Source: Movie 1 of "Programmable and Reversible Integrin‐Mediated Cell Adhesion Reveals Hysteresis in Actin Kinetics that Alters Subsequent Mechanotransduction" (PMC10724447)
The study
The authors culture human mesenchymal stem cells (hMSCs) on PEG hydrogels whose surface can be switched chemically. RGD, a peptide that integrins bind, is attached through DNA strands. Adding RGD-DNA presents the peptide ("ON"); adding a displacement strand removes it ("OFF"). They use this to ask how repeated changes in integrin ligand affect the way cells sense their substrate.

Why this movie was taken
It is part of the basic description of the culture system. Live hMSCs are filmed on one substrate during one cycle, stated as 1 h "ON" then 0.5 h "OFF". The label at top left gives the substrate state. It is a single greyscale-looking transmitted-light view with black side borders; no fluorescent marker is mentioned. No clock is printed and the frame interval is not given; the file has 529 frames, about 264 of them distinct. The gel stiffness for this movie is not stated. Scale bar 20 µm.

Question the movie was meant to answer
What do the cells' shape and contact with the substrate do, if anything, while the ligand is present and after it is removed?

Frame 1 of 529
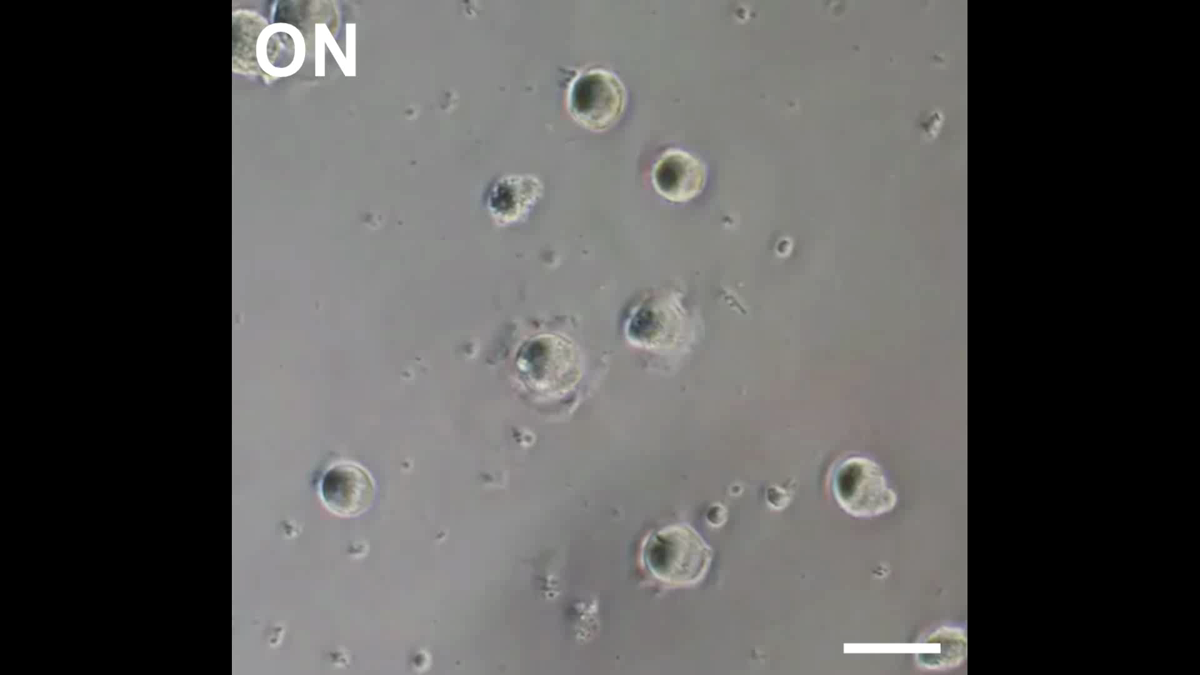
These human mesenchymal stem cells are at the very start of attachment: RGD is on offer, but most of them have barely begun to use it. The gel's PEG backbone resists protein adsorption, so the DNA-tethered RGD should be the main foothold. In adherent cells generally, integrins bind RGD, cluster and recruit talin and vinculin, linking the ligand to actin; Arp2/3-driven polymerisation then pushes out a thin lamella while myosin II pulls on the new adhesions, which is how a cell gauges its substrate. The displacement strand will remove the ligand from under those integrins, testing whether spreading depends on continued binding.

Most cells are still near-spherical and refractile, roughly 11–14 µm across, as expected when cortical tension outweighs adhesion. Two neighbours in the middle of the field are ahead, each with a thin, ragged skirt of cytoplasm around a still-round body, probably early lamellae gripping the gel. Another cell bears a rounded bulge, more like a bleb, where membrane swells away from the cortex, than an adhesive protrusion. A small, granular, irregular cell may be damaged or dying. Transmitted light shows shape only, so integrin engagement is inferred, and one frame cannot tell whether the skirts are advancing.

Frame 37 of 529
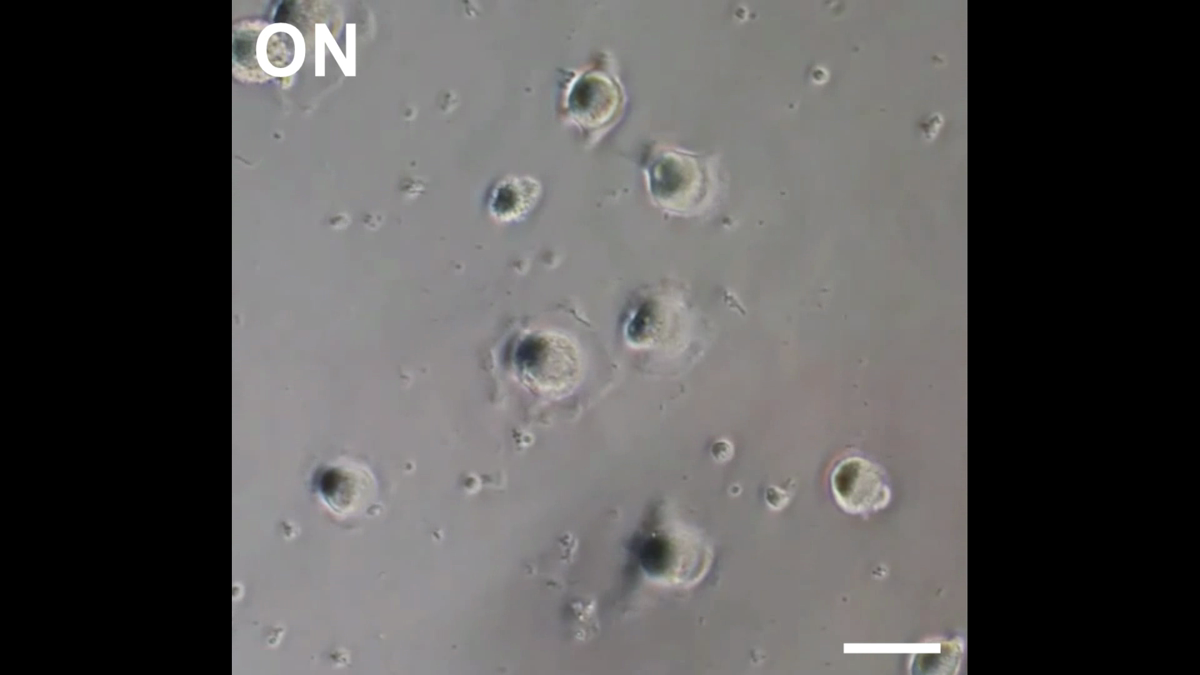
The cells are moving from passive settling to active spreading, each on its own schedule. The two middle cells, already ahead, push their skirts a few micrometres further out while their bodies stay tall and round, which supports reading the skirts as advancing lamellae. The two upper cells, smooth spheres at the start, now break symmetry: one puts out short pointed processes at opposite ends, the other a thin sheet with drawn-out corners. The lowest cell also sends out cytoplasm, as two pointed extensions on one side, and the lower-left cell gains a thin rim. Pointed corners with concave edges between them suggest local anchor points under tension, probably integrin clusters on RGD holding while actin pushes and myosin pulls.

The staggered starts probably reflect differences in when each cell made enough bonds or relaxed its cortex, since all share one ligand state. The blebbing cell still carries its bulge without a lamella, and the granular cell does not spread, consistent with poor viability.

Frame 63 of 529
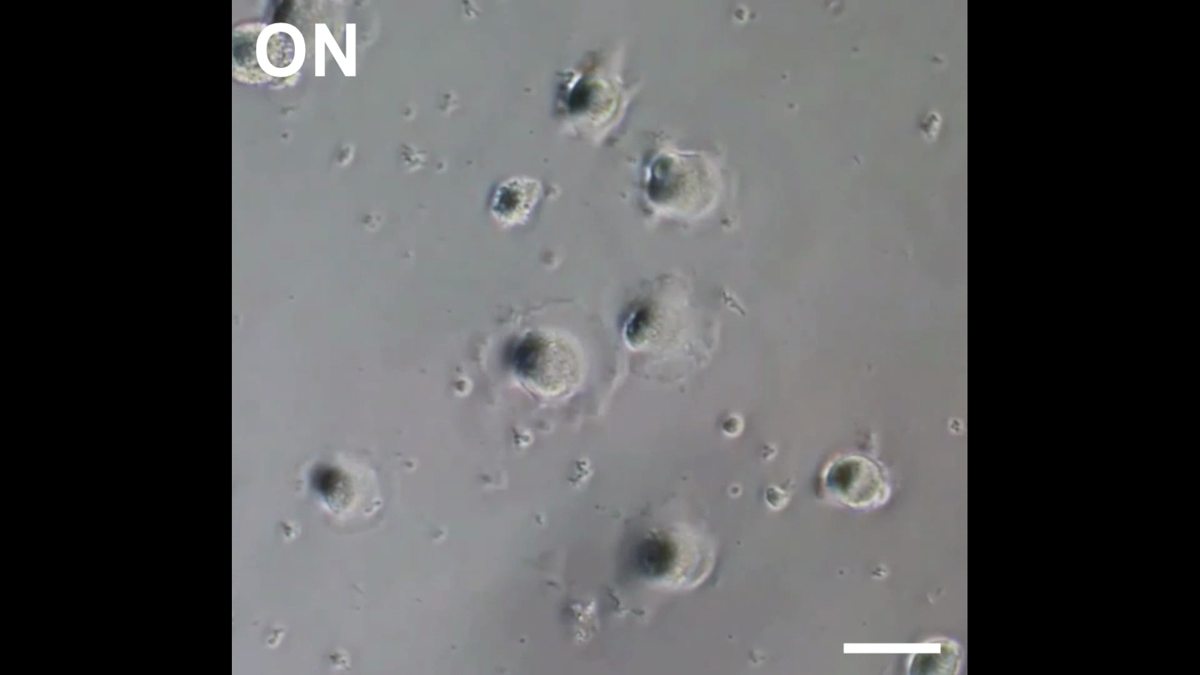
The cells keep converting height into contact area, and the right-hand middle cell is now flattening as well as extending a skirt. Its body loses its sharp round outline and merges into a broad, finely ruffled lamella, about 20 µm across. This probably means its cortex is yielding as actin pushes outward and new adhesions hold the edge. Its left neighbour keeps a tall body within a ragged skirt, so lamellar advance and body flattening are not tightly coupled.

The topmost cell instead grows sharper, longer spikes at its corners, suggesting a few strong anchors under myosin tension, while the cell below it widens its sheet. The lower-left cell widens its thin rim. The lowest cell's thick upward point holds its reach while it fans out into a thin, ragged sheet, so a raised protrusion is probably being laid down onto the gel. The blebbing cell's bulge becomes less prominent, and by the end a thin process reaches about 5 µm from the upper side of its still-round body. Even this cell has therefore begun to extend, with a spike before any broad lamella. The granular cell still does not spread.

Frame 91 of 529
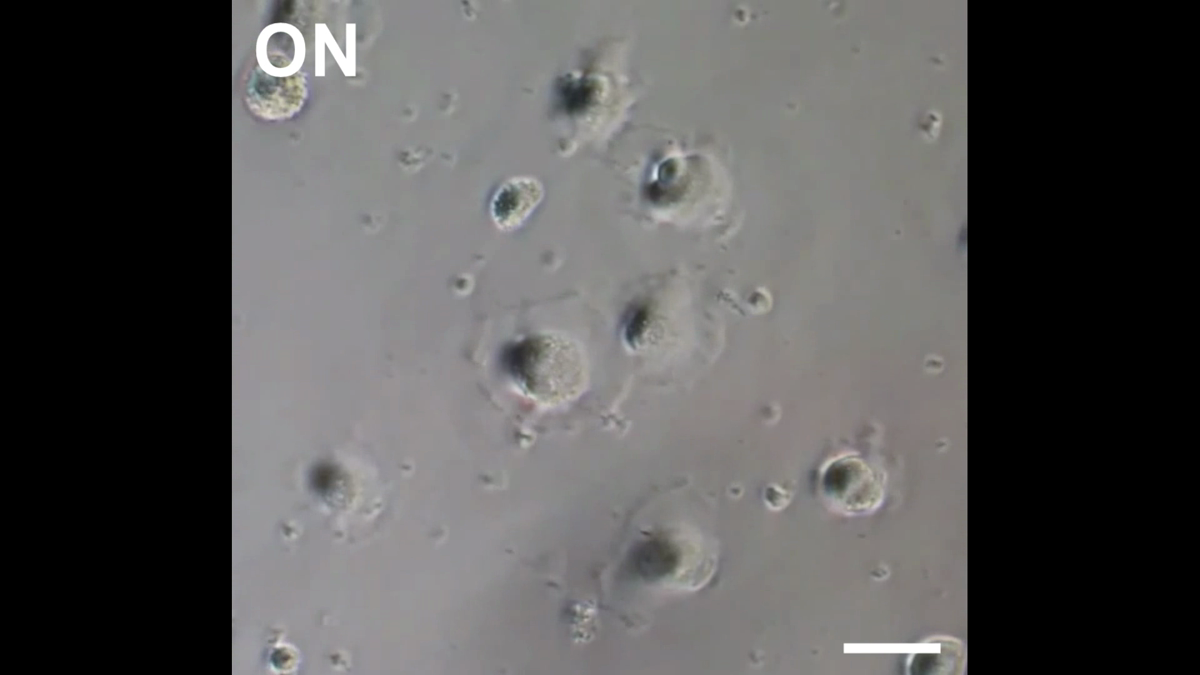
Spreading is now the behaviour of most cells in the field. The lowest cell extends the thin sheet above its body by a further 2 µm or so and joins it to a new sheet on its left, making it roughly 24 µm across, while its body loses its sharp outline. Its two early points therefore acted as starting places for one broad lamella, probably because adhesions made there let actin fill in the edge between them.

The left middle cell's skirt widens into a faint, angular sheet held at its corners, still around a tall body, while its right neighbour flattens further. The two upper cells also lower their bodies and extend thin margins, and the topmost cell's spikes become less distinct, perhaps as lamella fills between its anchors. The former blebber loses its bulge and lengthens its single process to about 7 µm, yet its body stays round, so a spike can grow before the cortex yields. The granular cell turns smoother and oval without a lamella. A round cell at the upper left shifts several micrometres late in the interval, suggesting weak attachment despite available RGD.

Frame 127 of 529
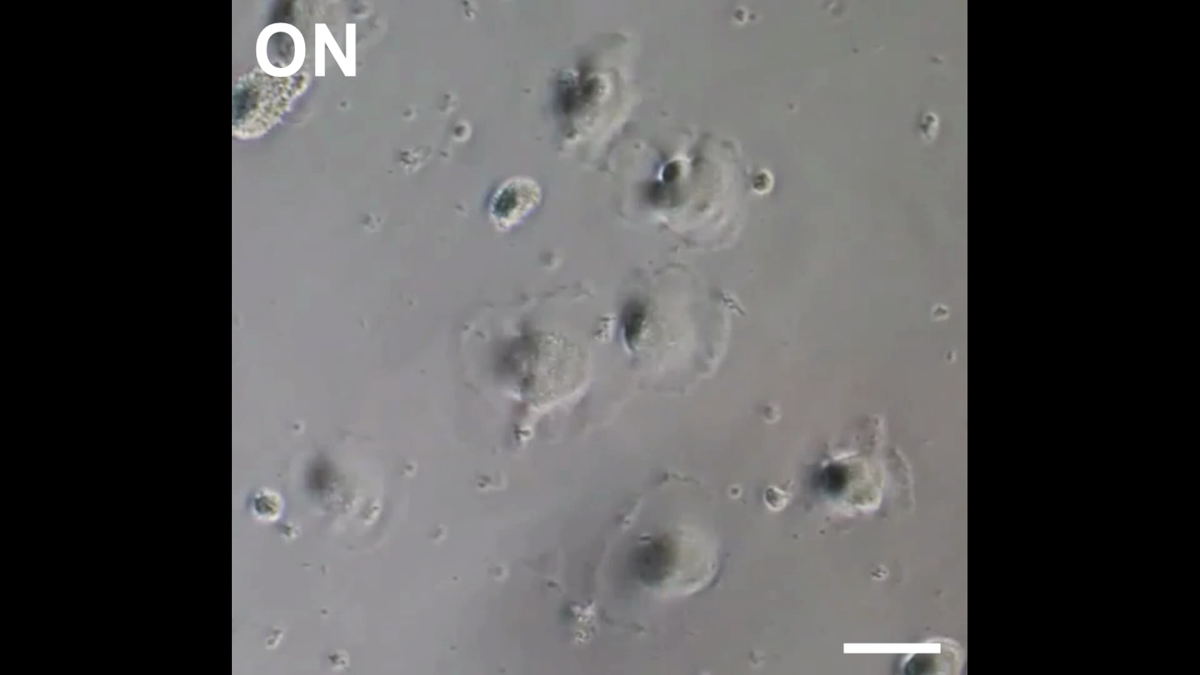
The cells are shifting from spreading at a few pointed anchors to spreading around most of their perimeter. The left middle cell finally lowers its tall body, which loses its dark, sharp outline as the sheet fills in between its corners, reaching roughly 30 µm across. Its right neighbour and the second upper cell acquire rounder, ruffled margins, and the lower-left cell flattens into a wider rim. Probably adhesions now form along much of each edge, so actin-driven protrusion is supported nearly everywhere rather than at isolated points.

The former blebber follows, adding a thin, curved sheet several micrometres to one side of its still-round body, beside the process it already had. Its blebbing was therefore a delay rather than a failure to spread, perhaps because its cortex had to settle first. The lowest cell keeps its new sheet. The granular oval cell still does not spread, and a rough, granular cell at the upper left drifts and changes outline without spreading, so it is probably loosely held or damaged.

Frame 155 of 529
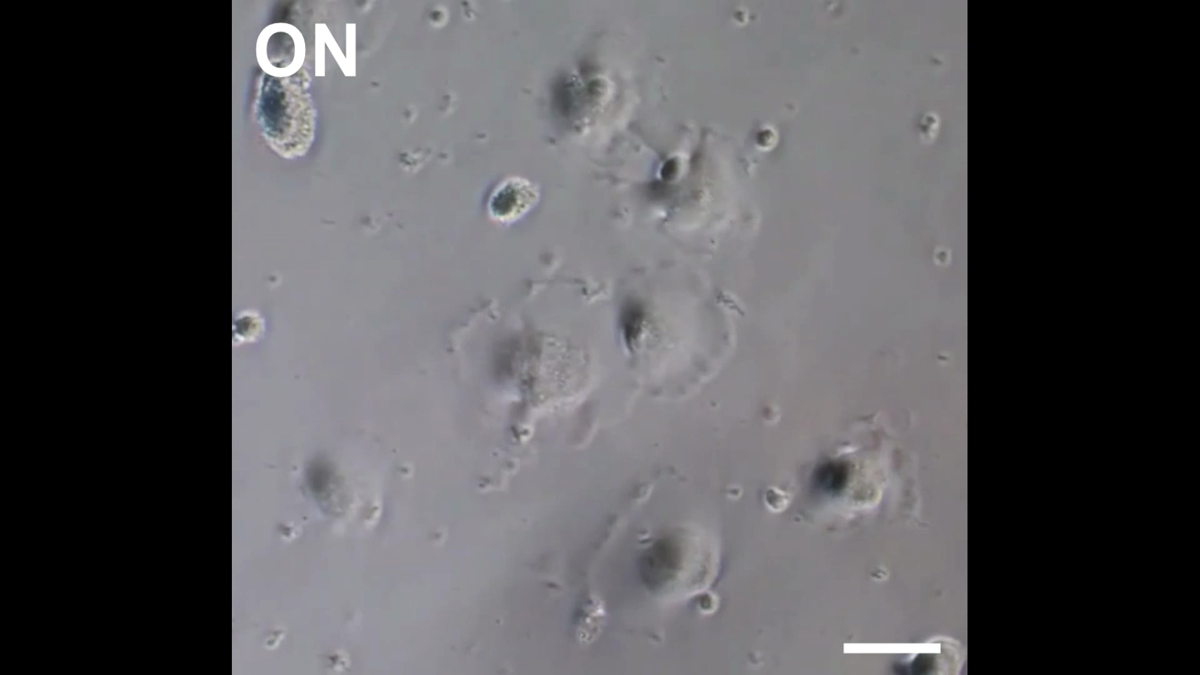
The spreading cells are slowing from broad expansion to reworking the edges they have already laid down. The two middle cells gain only about 1–2 µm at their outer margins, and the left one now spans a little over 30 µm. Their edges are ragged or scalloped, which suggests a cycle in which actin pushes short stretches forward and myosin pulls back those not held by adhesions. The former blebber's sheet creeps outward and becomes more irregular, so this late starter is still following the same route.

The second upper cell loses its rounded sheet on the side facing the topmost cell, where thin, straight strands now lie. These are probably retraction fibres left at points that stayed anchored, although filopodia or tension folds could look alike. The lowest cell keeps its sheet, now with a straighter flank, as if pulled taut between anchors, and a drifting round particle lodges against the margin on its opposite side.

The oval granular cell stays put without spreading, while the upper-left granular cell slides and turns abruptly late on, confirming that it is barely attached.

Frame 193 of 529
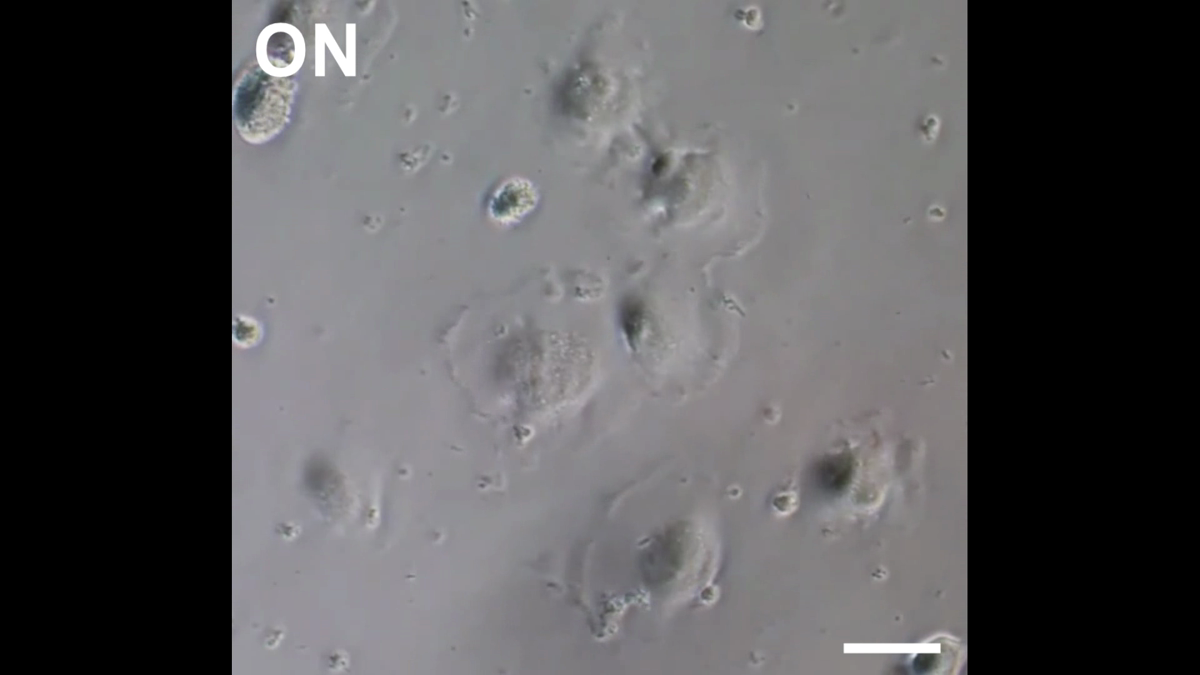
The spreading cells keep adding area, but through repeated push and withdrawal rather than steady growth. At the outer margin of the left middle cell, the thin sheet crumples into a short, thick fold and then flattens out again as a smoother edge, about 2 µm further on at most. This supports the earlier cycle idea: actin probably pushes out a lamellipodium, unanchored stretches ruffle back, and new integrin–RGD bonds help hold the next attempt.

The second upper cell extends a broad, thin lamella away from the topmost cell, its curved lower edge nearly reaching the right middle cell. The lowest cell swells its straight flank outward. A granular clump that had lain on the gel beside its lower corner since the start is now drawn out toward the body within about a minute, after the lamella reaches it. Rearward actin flow coupled to the clump could pull it in this way, although a loose clump might also be shifted by a folding ruffle.

The former blebber makes little net progress. The oval granular cell still does not spread, and the upper-left one keeps drifting, so available ligand alone does not ensure firm attachment.

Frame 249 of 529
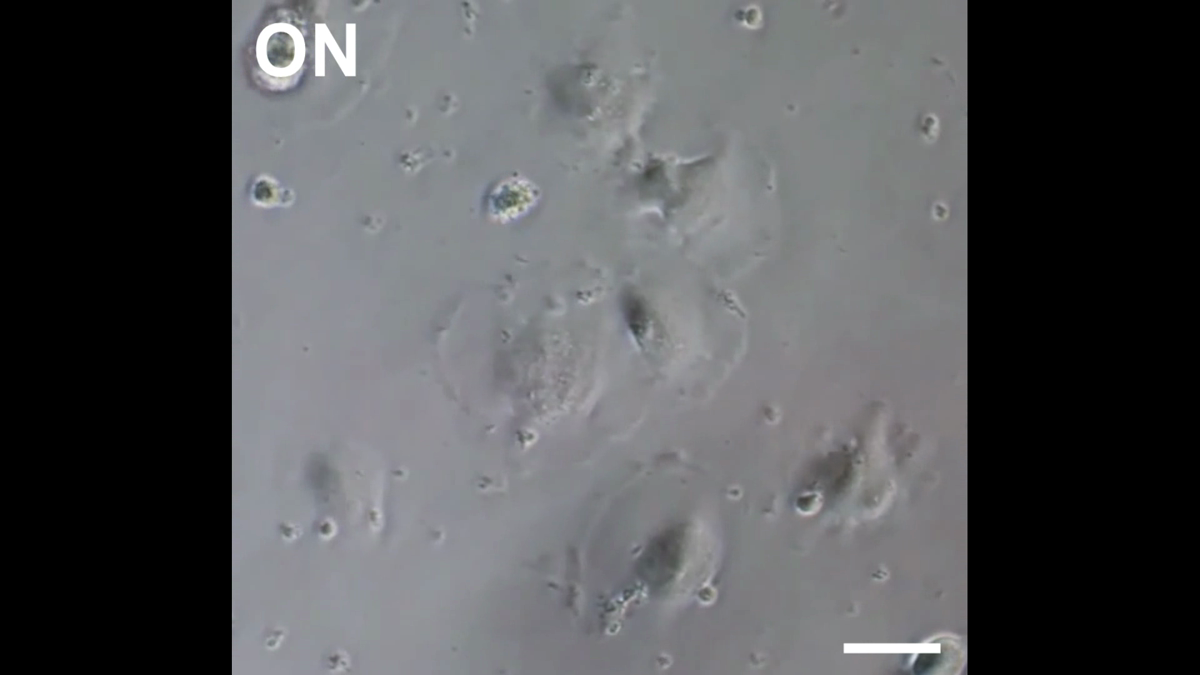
With RGD still presented, the cells are flattening the bodies left above their sheets, while most edges gain only 1–3 µm. The left middle cell shows this best: its granular body fades into the sheet as its edge thickens once and smooths again. Its right neighbour's body narrows to a ridge. Spreading is slowing in these cells, probably as membrane supply, cortical tension and adhesion come into balance, although their margins have not stopped.

The former blebber finally commits its body, becoming lower and angular and raising its upper process into a pointed ridge, so its earlier stall was temporary. A small round particle that had rested beside it since the start moves about 4 µm onto its body in the first half of the interval and then stays there; rearward actin flow could carry it once the cell's margin reached it, though other contact or pulling is possible. The second upper cell's centre becomes concave and strut-like as its lamella widens by 3–4 µm, the fastest edge in the field, suggesting myosin tension between anchors. The lowest cell rounds its sheet into a broad arc.

A small round cell with a bleb drifts nearly 30 µm, mostly late, and the upper-left granular cell also slides, so neither is firmly attached.

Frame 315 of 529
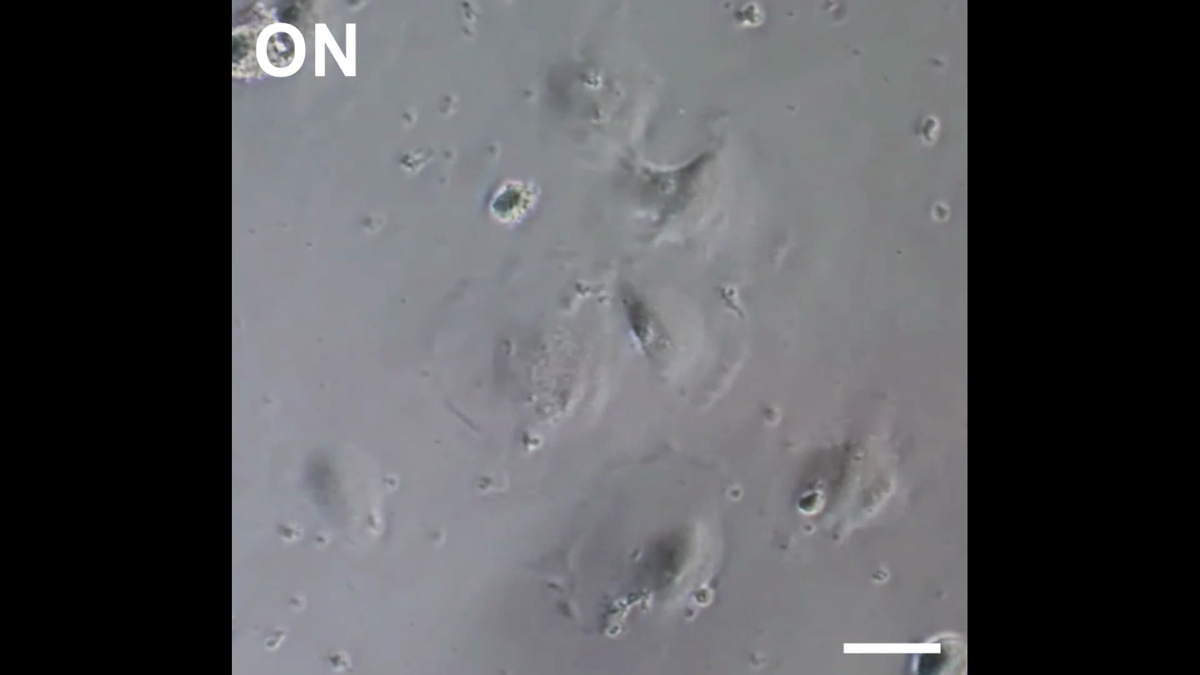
With RGD still on offer, the cells reorganise tension while their outer margins creep on. The second upper cell shows both: its short, irregular notch facing the topmost cell lengthens step by step into a smooth concave arc about 17 µm across, the struts in its centre merge into a more even body, and its thin lamella on the far side advances a further 3–4 µm. In adherent cells generally, such arcs form where adhesions hold two corners and a contractile actomyosin bundle pulls the free edge between them inward. That is probably happening here, with the topmost cell or the gel beside it holding one end. Contraction at one edge and protrusion at another make this cell front–back polarised in shape, though it does not travel.

The former blebber loses its tall pointed process and ends lower and rounder on that side, so the process was probably withdrawn or absorbed into the sheet. The lowest cell's lamella gains about 2 µm and its rim becomes fainter, suggesting thinning, though focus could contribute. The two middle cells gain only about 0.5–1.5 µm. The small blebbing cell drifts away, and the upper-left granular cell still slides, while the oval one stays unspread.

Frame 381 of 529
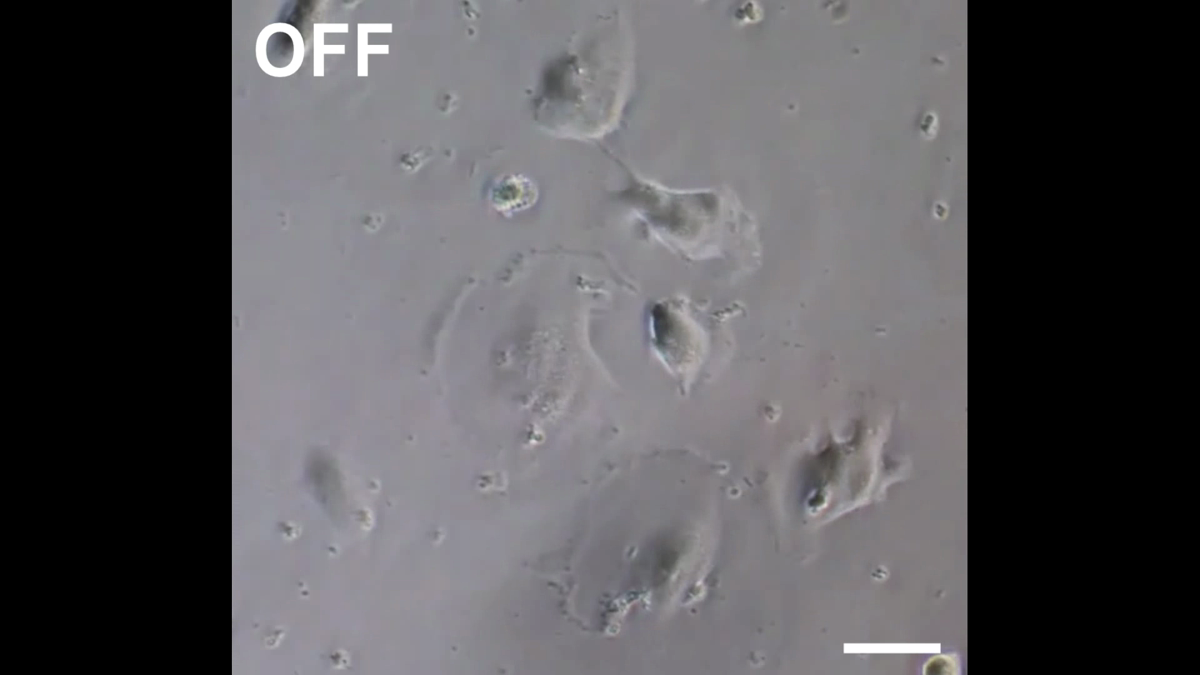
Ligand removal halts edge advance almost at once, and stored tension then wins over adhesion in one cell after another. The lowest cell's broad margin has crept outward all through ON; within about a minute of the switch it stops, then draws back smoothly by about 2 µm. The left middle cell's outer edge turns round a little later. This suggests that fresh integrin–RGD bonds are needed to keep a margin, while older ones still hold the body spread. Several cells then give way: the right middle cell starts to gather about 3.5 min after the switch, and the upper cells and former blebber recoil in a single step at about 5 min. In earlier work on such gels, state switching took 10–20 min [PMC9652405], so these cells probably fail before all RGD has gone, once too few bonds oppose myosin.

The topmost cell draws into a teardrop, and the second upper cell contracts from it, leaving a thin strand between them, probably a retraction fibre or cell–cell tether. Its concave arc becomes straighter as the cell narrows. The right middle cell gathers into a compact, tapered body, and the former blebber pulls back between pointed remnants. The left middle and lowest cells stay broad, so release is uneven. The drifting granular cell leaves its position around the switch, perhaps swept by fluid exchange.

